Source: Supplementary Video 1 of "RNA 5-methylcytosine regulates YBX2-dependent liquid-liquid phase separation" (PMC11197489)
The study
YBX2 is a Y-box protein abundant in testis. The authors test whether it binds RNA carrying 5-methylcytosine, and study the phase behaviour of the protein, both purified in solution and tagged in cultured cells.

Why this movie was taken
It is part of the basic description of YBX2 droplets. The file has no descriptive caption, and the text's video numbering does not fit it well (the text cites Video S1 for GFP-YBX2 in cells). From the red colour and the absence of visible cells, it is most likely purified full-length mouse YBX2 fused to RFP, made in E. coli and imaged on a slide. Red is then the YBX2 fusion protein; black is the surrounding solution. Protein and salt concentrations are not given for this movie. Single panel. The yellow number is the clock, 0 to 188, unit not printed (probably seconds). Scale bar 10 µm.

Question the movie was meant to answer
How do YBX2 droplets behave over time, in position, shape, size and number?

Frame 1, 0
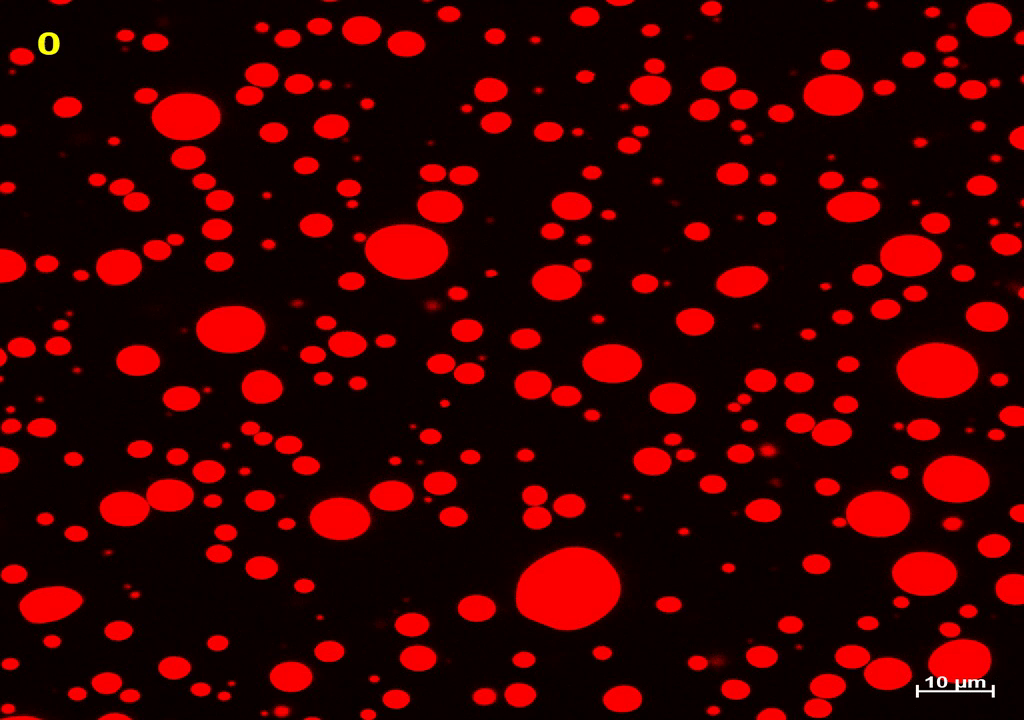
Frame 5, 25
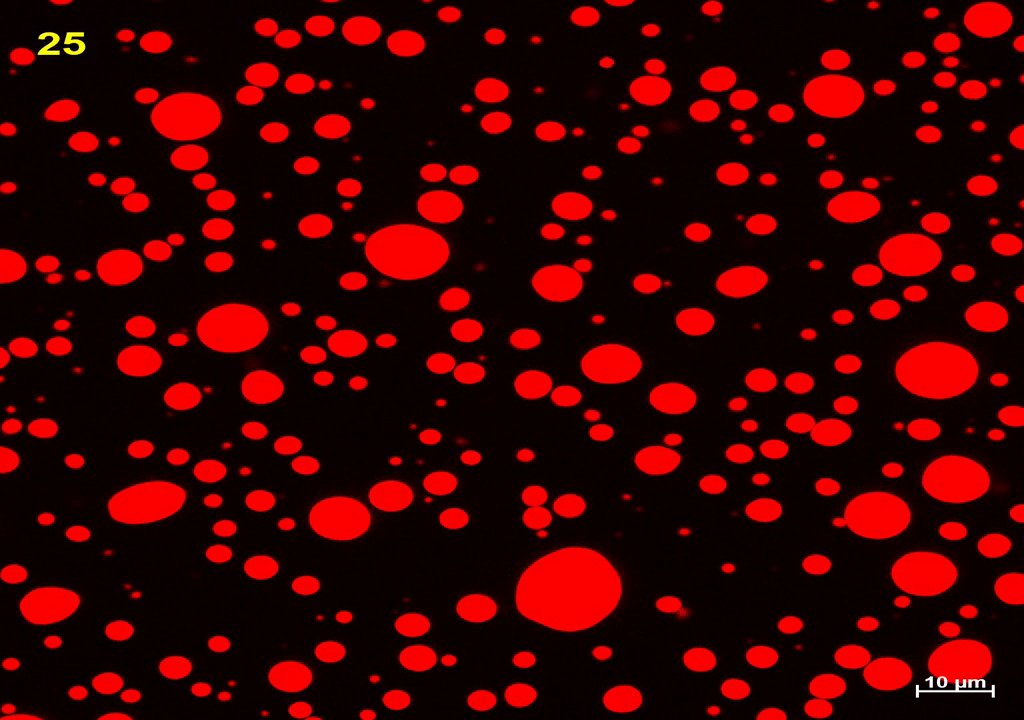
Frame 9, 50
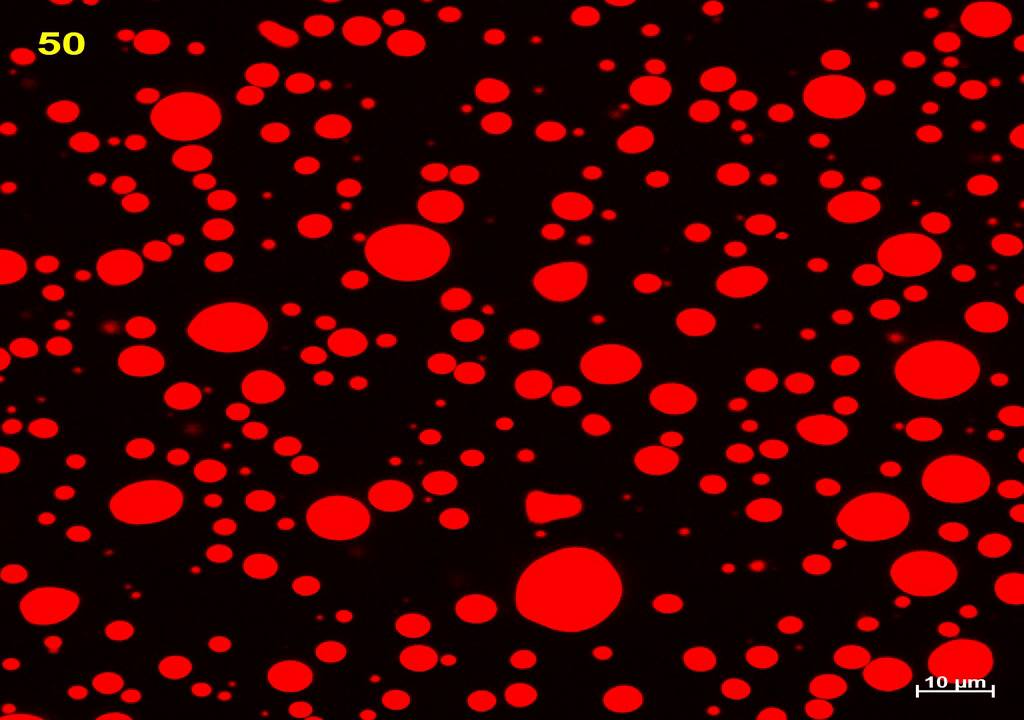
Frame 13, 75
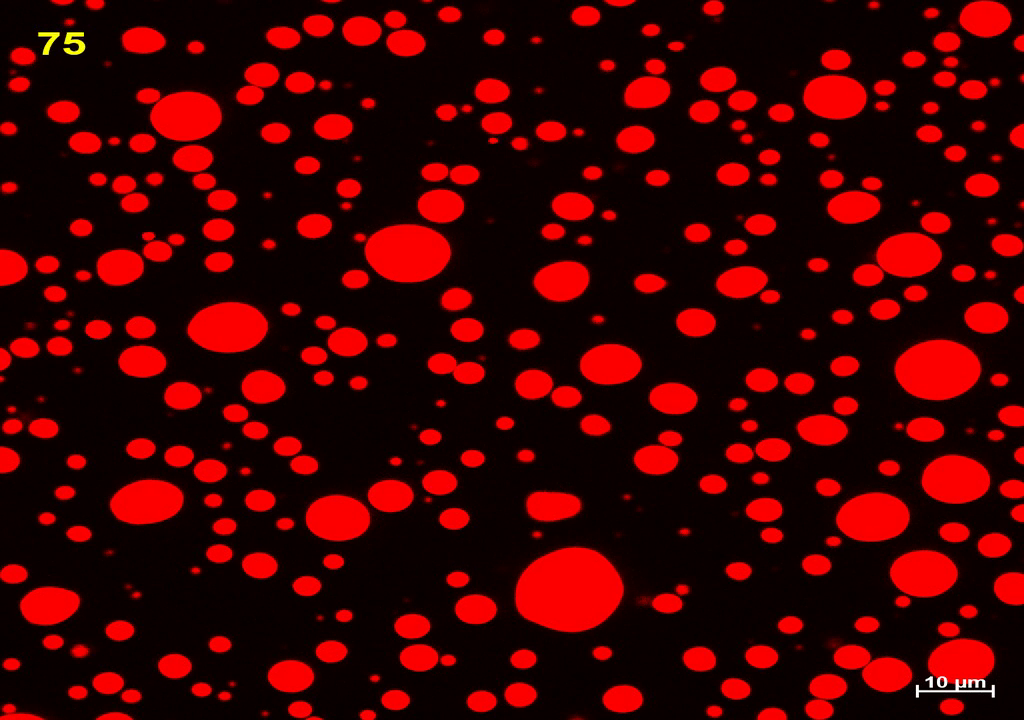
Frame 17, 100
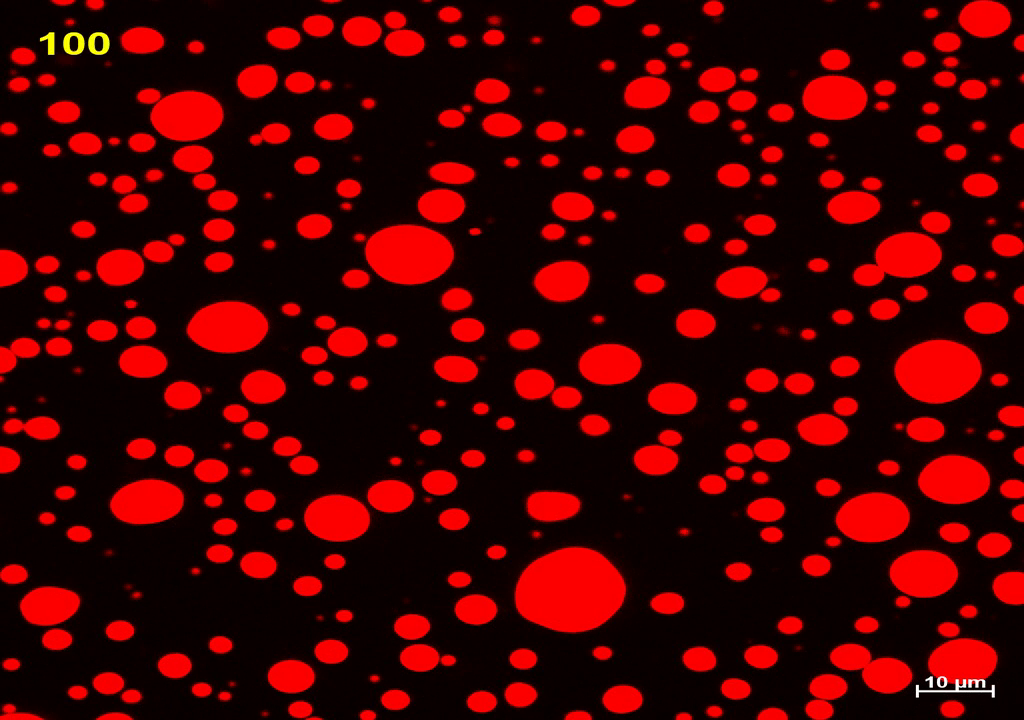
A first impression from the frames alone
Slow widening of large YBX2 droplets looks one-sided: one edge creeps outward while the opposite edge stays or retreats. Comparing outlines across the sheets, the 10 µm droplet's edge facing the field centre advances steadily by roughly 1 µm, while its far edge hardly moves. The largest droplet gains mainly on its right, and its angular left side stays put. The 8 µm central droplet shifts gradually leftward by roughly 0.7 µm as it widens, while established droplets a few µm away hold position. The directions differ between droplets, so stage drift does not fit. A focus shift should widen a symmetric droplet about equally on both sides, so it does not explain this well. Inference: these droplets are partly anchored at the glass, and protein gained from above or from solution, or wetting, pushes out the free side. The shifts are small and read by eye.

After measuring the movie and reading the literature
Large protein droplets grow lopsidedly and shift sideways
Most large YBX2 protein droplets in this one recording grow lopsidedly: one part of the rim creeps outward by up to one or two micrometres while another stays or draws back, in no shared direction; uneven sticking to the glass or one-sided feeding could explain it, and this movie cannot decide.

The test that a stuck rim most needs came out negative, so the cause stays open; the lopsided growth itself is real.

Droplets of purified YBX2 rest, presumably, on glass and slowly grow. The first reader saw by eye that one edge of each large droplet advanced while the other stayed. With sub-pixel outlines and drift removed, this holds for 3 of 3 named droplets: the 10 µm droplet's left edge moved 0.01 µm and its right edge 1.12 µm; the largest gained 0.18 µm left and 0.99 µm right; the 8 µm droplet advanced 1.23 µm left and retreated 0.31 µm right. Across the field, 27 of 43 measurable large droplets are one-sided, and 22 of the 30 that clearly grow; only 3 of 43 advance all round. Noise is about 0.01 µm.

Stage drift, field distortion and focus do not explain it. There is no shared or centre-seeking direction, so "toward the field centre" is not a rule. Shift goes with growth even after accounting for size.

Why? If each rear rim were stuck, rear rims should cluster at zero motion. They do not, compared with shuffled growth and shift (27% against 28-30%). Most draw back slightly (median -0.20 µm), and in 23 of 30 growers the shift exceeds the radius gain. Complete anchoring is therefore wrong for most. Partial sticking with slipping remains my leading account, at 45%: three fused pairs round up slowly, and a pointed droplet in the paper's Fig. 3b keeps its point for about 800 s while its interior recovers by FRAP. One-sided feeding by small droplets is a close rival, at 35%; it naturally gives retreating rears. I could not link shifts to 39 visible disappearances, but droplets landing from above would be missed. Leading edges advance in bursts, but that comparison is biased by noise.

Glass contact, height and volume are untested: interiors are saturated and there is no z-stack or passivated control. The other two movies are of cells, so everything rests on one recording.

I found no mention of rim motion, wetting or pinning in the paper passages and figures examined; the Fig. S3e image was unavailable. Adhesion and pinning of condensates on slides, and their distortion of fusion kinetics, are already known (PMC10586374). What is left is a measured example, and a caution: outlines and rounding speed in this movie may reflect the slide as well as the protein.

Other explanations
A. One-sided feeding: small droplets merge in from one side or from above off-centre, and the centre of mass shifts toward them (about 35%, may act together with sticking). For: shift/growth above 1, retreating rear rims, visible blobs near growing rims. Against: 39 vanishing-neighbour events gave a shift toward the lost droplet of 0.024 +/- 0.020 µm, no different from 368 persisting neighbours (p=0.32). The detector is crude and blind to droplets from above, so this is inconclusive.
B. Attraction, repulsion or growth into open space (about 8%). For: a weak tendency away from neighbours at one radius (cos -0.20, p=0.06, one of seven tests). Against: other tests null, pair approach or separation null at short range (8-12 µm: +0.07 +/- 0.07 µm).
C. Drift, flow or field distortion (<2%): affine fit lowers x-shift SD only from 2.21 to 2.17 px.
D. Focus or intensity change (about 3%): edge width constant, small droplets shrink while large ones grow. Interiors are saturated, so height is unreadable.
E. Free Brownian motion or another unidentified drive (about 7%): small droplets shift less than large ones and large-droplet MSD rises faster than linearly with lag, against simple diffusion.

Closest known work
PMC10586374 (opened), nearest: condensates adhere to slides because of low surface tension, pinning distorts fusion of sessile droplets, and advancing/receding hysteresis is explained. Left as new: a count of lopsided growth and growth-linked shift in one YBX2 recording, with cause undecided.
PMC11145189 (opened): condensates adhere to glass, move freely when it is passivated and arrest with anchors; no lopsided growth in passages read.
PMC11919390 (opened): static contact angles of Ddx4 condensates on membrane and glass.
PMC11082165 (abstract only): condensates swim along chemical gradients; no shared direction here.
PMC9802364 (abstract only): one-sided pinning of millimetre drops on engineered surfaces.
A YBX1/YBX2 wetting search gave nothing relevant.

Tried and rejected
Came out against my first reading: no excess of stationary rear rims (p=0.67-0.73; the spread of growth minus shift is narrower than an unrestricted shuffle, p=0.0002, but not within size groups, p=0.13), so I lowered anchoring from 70% to 45%. Rejected: drift and affine stretch, focus, shared or centre-seeking direction, neighbour effects. Inconclusive: visible capture. Failed attempts: merged-pair aspect crashed and then locked on to the largest droplet; only a check is used. Four-edge fits fail on concave droplets, e.g. (145,502) in a check, and droplet 876 in a check has an outline error; neither is used.

